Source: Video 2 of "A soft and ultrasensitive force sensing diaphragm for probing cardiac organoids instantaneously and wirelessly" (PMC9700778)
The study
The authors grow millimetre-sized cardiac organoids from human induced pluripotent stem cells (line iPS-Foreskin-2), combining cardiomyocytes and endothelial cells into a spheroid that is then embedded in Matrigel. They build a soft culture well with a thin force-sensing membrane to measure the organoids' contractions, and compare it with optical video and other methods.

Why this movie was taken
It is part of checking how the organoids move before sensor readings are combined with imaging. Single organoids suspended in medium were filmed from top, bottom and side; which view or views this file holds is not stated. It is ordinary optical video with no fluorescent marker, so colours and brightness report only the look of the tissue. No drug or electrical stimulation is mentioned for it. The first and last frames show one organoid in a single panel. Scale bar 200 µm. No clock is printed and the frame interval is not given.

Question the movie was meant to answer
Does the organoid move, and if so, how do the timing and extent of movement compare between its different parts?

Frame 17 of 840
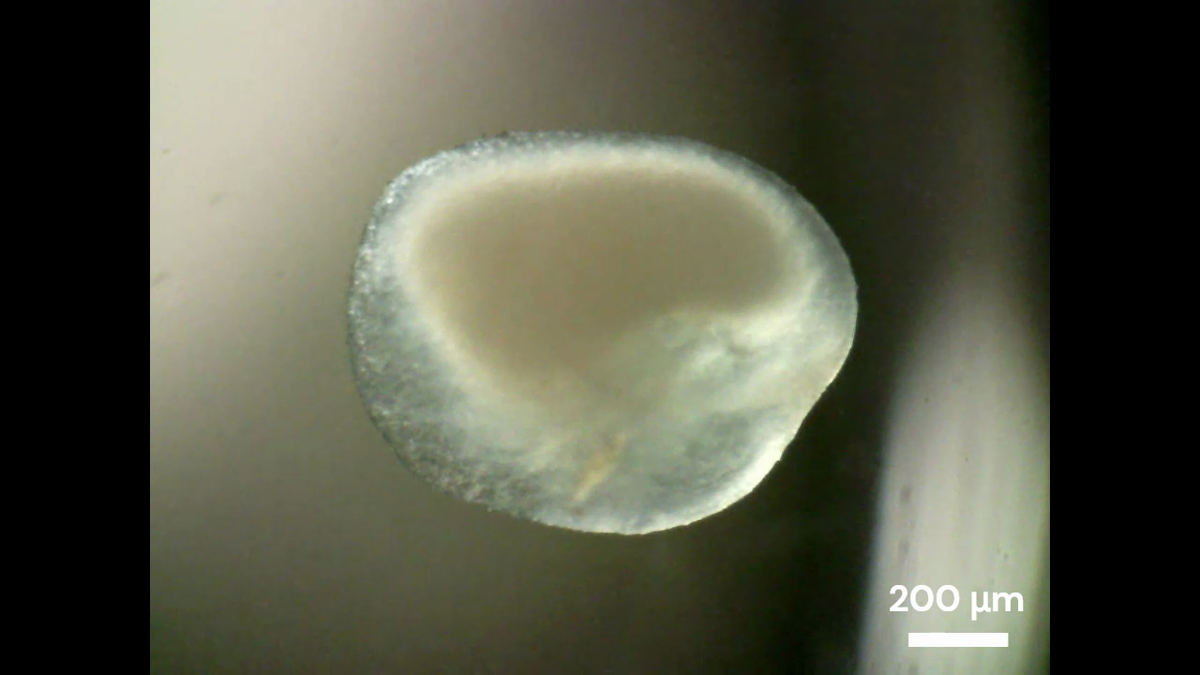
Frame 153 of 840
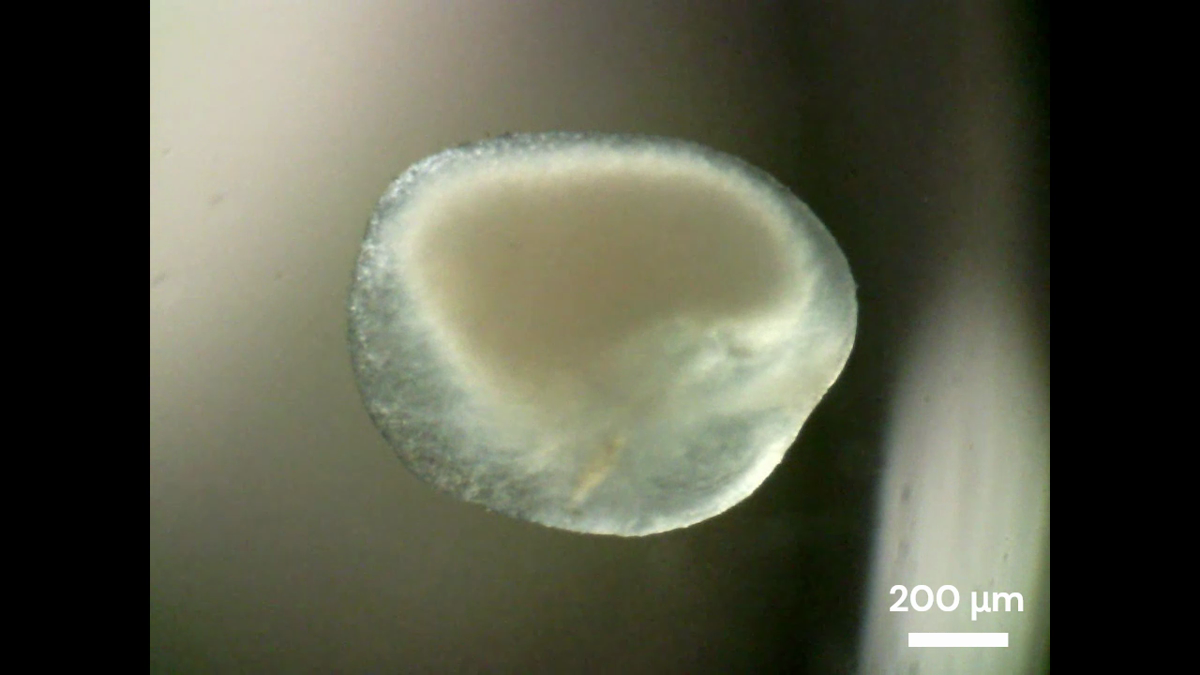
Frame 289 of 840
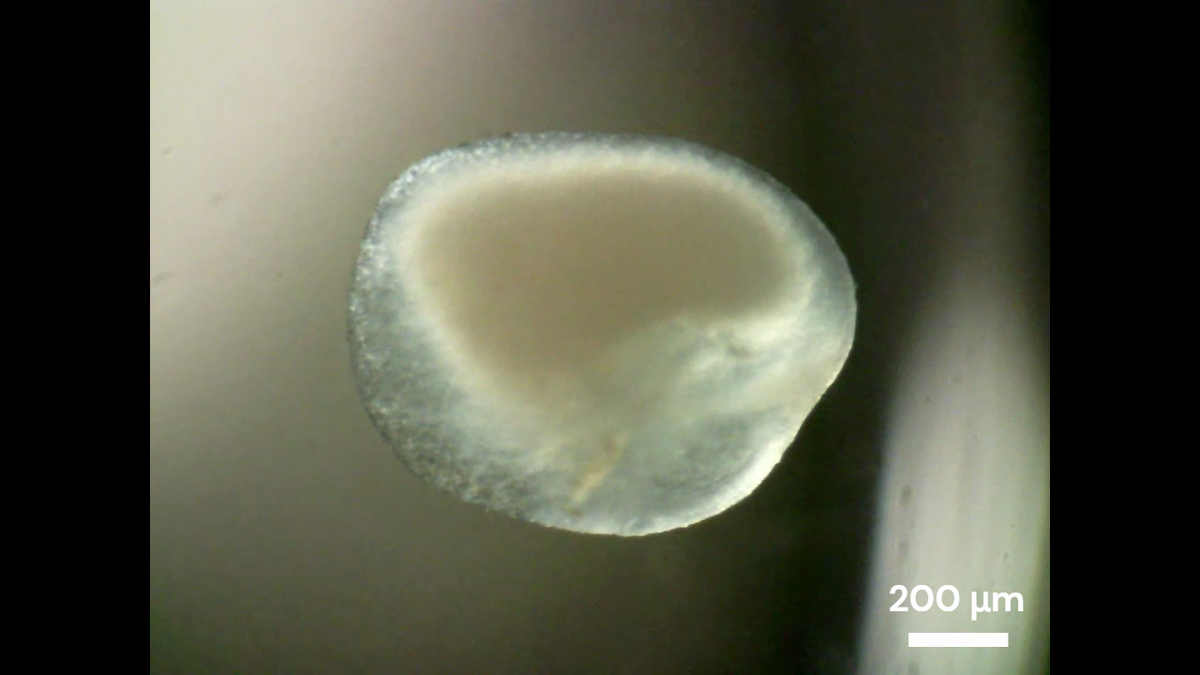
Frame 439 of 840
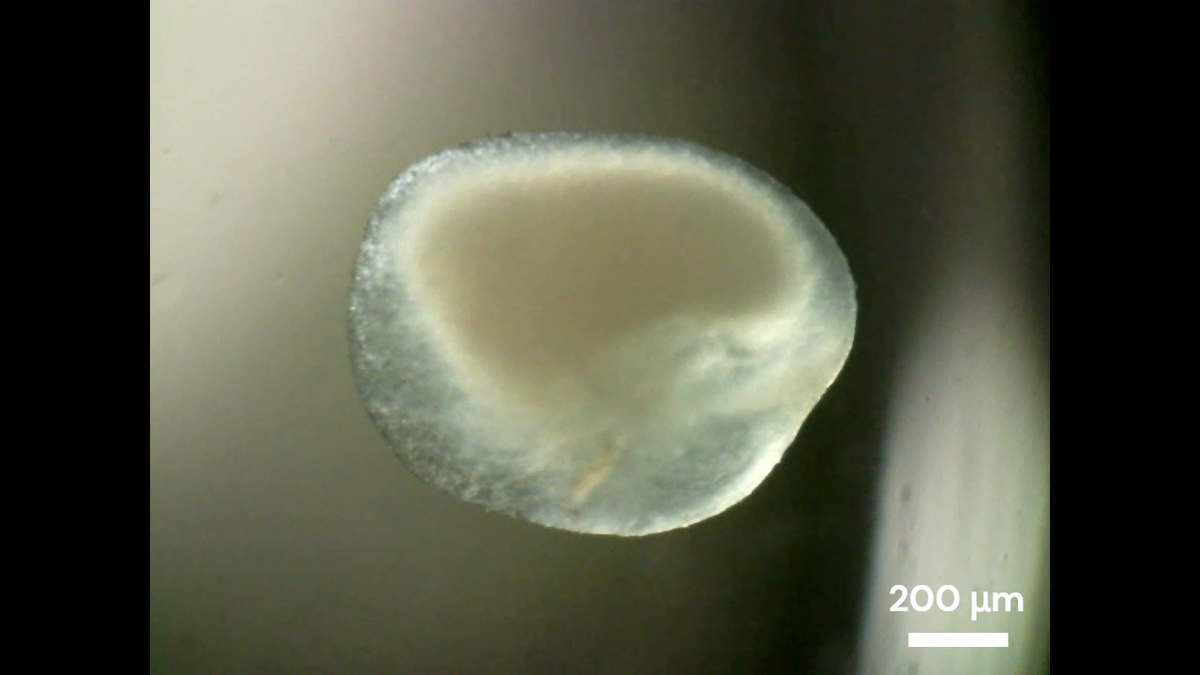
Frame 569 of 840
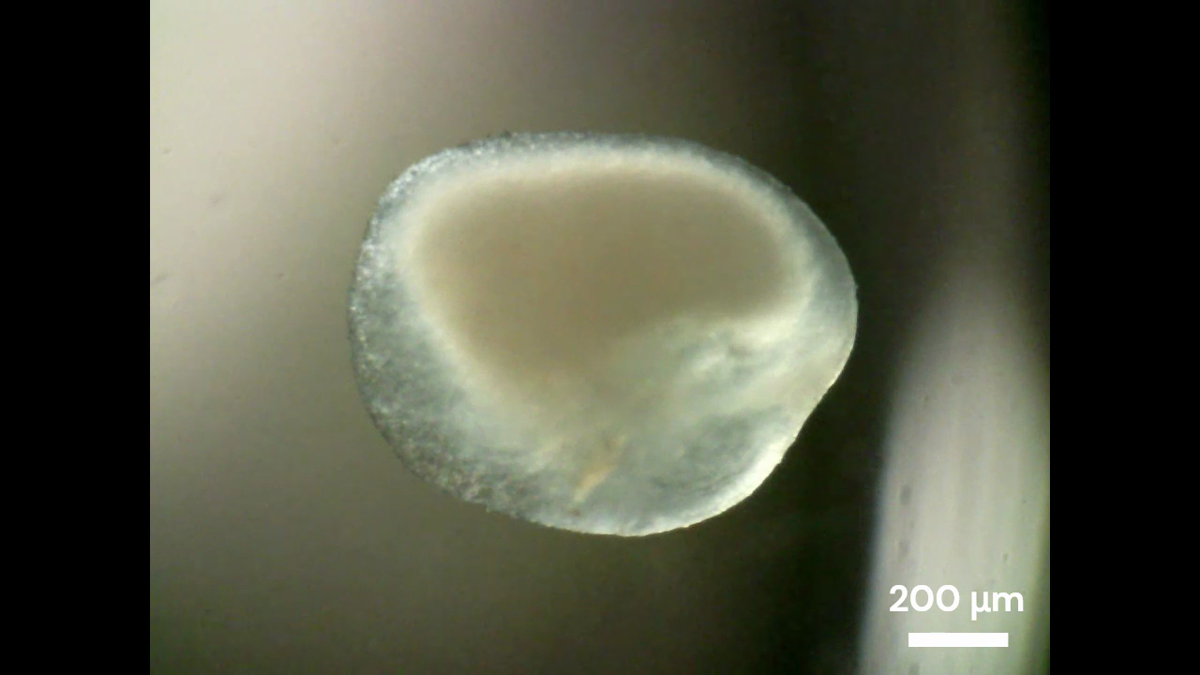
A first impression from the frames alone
Neighbouring margins move in opposite directions on every beat: the shoulder goes in while the notch bulges out. Measurements in the notes show the shoulder drawn about 12-13 µm toward the dense mass while the nearby hollow moves about 10 µm outward. The kymograph across the notch margin shows this outward excursion on every beat to the end. A uniformly contracting spheroid should draw its whole outline inward. Soft, nearly incompressible tissue keeps its volume, so squeezing one compartment must displace another. The inference is that the lobe is a compliant, muscle-poor compartment filled by contraction of the dense end, like a simple squeeze-and-reservoir arrangement. Alternatives are active muscle in the lobe working out of step, a fold at the crease acting as a hinge, or out-of-plane tilt that changes the outline. This matters for the sensor study because a force membrane touching the lobe and one touching the shoulder could report opposite signs.

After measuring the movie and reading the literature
Beating heart organoid bends instead of simply shrinking
In one heart organoid filmed from one side, on all 50 beats the upper side shortened and its shoulder moved in while the lower side with its notch and lobe moved out, a pattern that fits a flexing body better than uniform shrinking, although tilting toward the camera could not be ruled out.

What is missing comes first: this is one organoid in one view. There is no second simultaneous view, no muscle marker and no other movie able to test it (0 of 4 opened). Motion is seen; its cause is inferred.

A heart organoid is often pictured as a ball that shrinks on each beat. This one does not. On 50 of 50 beats the upper-right shoulder moved inward, about 6.5 µm, while the notch moved outward, about 5.2 µm, and on 50 of 50 the opposite signs remained after rigid motion was removed. The background was still. The observation is therefore real, with about half the stated amplitude, and it is not a local bulge: the whole lower-right margin goes out.

The upper wall shortened by about 3% and the lobe lengthened by about 1% on every beat, and the two ends rotated in opposite senses. That is the pattern of a body bending with its active side on top. A single bending term predicted left-out sectors better than rigid motion, affine squeeze or tilt alone on 50 of 50 beats, and its curvature was far above the relaxed-tissue null.

Three results go against bending as the whole story. It leaves about 30% of motion unexplained. Adding tilt improved the fit on 50 of 50 beats, so movement out of the plane may take part. And a short stretch of the upper-left outline also appears to move out slightly, though tracking is weak there.

The squeeze-and-reservoir reading is partly supported. Lobe area grew on all beats and the dense core narrowed. But matched columns show the core lengthening by only 2.1 µm, the lobe mainly travels as a block, and the notch moves slightly before the shoulder on 50 of 50 beats, a lag smaller than the sampling step. That the lobe is muscle-poor remains untested.

The paper shows six views (Fig. S13) and compares beat frequency (Fig. S14); its force model assumes uniform contraction. I found no report of opposite motion. The nearest known result is stretched, bulging muscle in ischaemic pig ventricle (PMC9579492): there, weak muscle bulges under cavity pressure. What is left as new is a bending-like pattern in one free, undrugged organoid: a new case of a known kind. Whether it changes a sensor's reading was not measured.

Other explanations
1. SQUEEZE INTO A COMPLIANT RESERVOIR (first reader's; about 15% as main cause, with some contribution likely). For: lobe projected area rises 1.35% on 50 of 50 beats; the dense core narrows by 10.6 µm (left edge +2.6, right edge -8.0). Against: measured in the same columns, core top moves down 7.9 and core bottom 10.0 µm, so it lengthens only 2.1 µm, less than the 4.8 µm suggested by unmatched columns; the lobe mostly travels bodily (about 5 µm); the band between is compressed; the notch precedes the shoulder on 50 of 50 beats. Volume conservation cannot be tested in one view.
2. RIGID SWING. Contributes 31-33% of motion, but the opposite signs survive its removal on 50 of 50 beats.
3. OUT-OF-PLANE TILT (about 15% as main cause). Alone: cross-validated 0.13, below bending on 50 of 50 beats. Combined with bending it helps on 50 of 50. The tilt test assumes a half-ellipsoid. Rigid tilt does not readily shorten the upper rim 3% from both ends. Not excluded.
4. LOBE MUSCLE OUT OF STEP (about 4%). Half-rise times at 90 tracked windows fall mostly within about 1.5 frames. Weak lobe contraction cannot be excluded.
5. ARTEFACT (about 1%). Static background; lags differ left to right on the same rows, against rolling shutter.

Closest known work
NEAREST: PMC9579492 (opened, passages read): in isolated pig hearts, muscle that lost contraction shows positive systolic stretch (bulging) while normal muscle shortens; it calls this well known, citing Tennant & Wiggers 1935. Same: part of one cardiac tissue shortens while another is stretched outward. Differs: ischaemic whole ventricle bulging under cavity pressure; here an undrugged, free organoid with no shown pressure, and no proof the lobe is non-contractile.
PMC10643565 (opened): displacement in human iPSC cardiomyocyte clusters embedded in gel; contraction differs with depth and orientation. My keyword search for outward, opposite-direction, expansion or bending found no match.
PMC5618030 (opened): moving-pixel analysis and beat spread across a cardiac organoid; no strain in the passages read.
PMC13492994 (opened): displacement and strain maps of 670 microbundles on fibroTUG platforms; mainly non-rotational contraction.
PMC5343287 (opened): cross-sectional beat transmission in cardiac cell sheets.
All were read by keyword, not in full. LEFT AS NEW: the bending-like displacement pattern of one free cardiac organoid. Bending of muscle on a passive layer is established knowledge for muscular thin films; my search returned no cardiac paper on it.

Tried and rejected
Uniform contraction (isotropic term adds nothing). Pure rigid swing (opposite signs survive on 50 of 50). Affine squeeze and tilt alone (worse than bending on 50 of 50). Camera motion. Bending in the other in-plane direction (adds 0.003). My earlier core-lengthening figure of 4.8 µm, from unmatched columns, is withdrawn: matched columns give 2.1 µm. Outline tracking on the low-contrast left and top rim was unreliable, so interior texture was used. Dense optical flow only guided the eye. Edge tracking in Movies 3 and 4 could not answer the question.

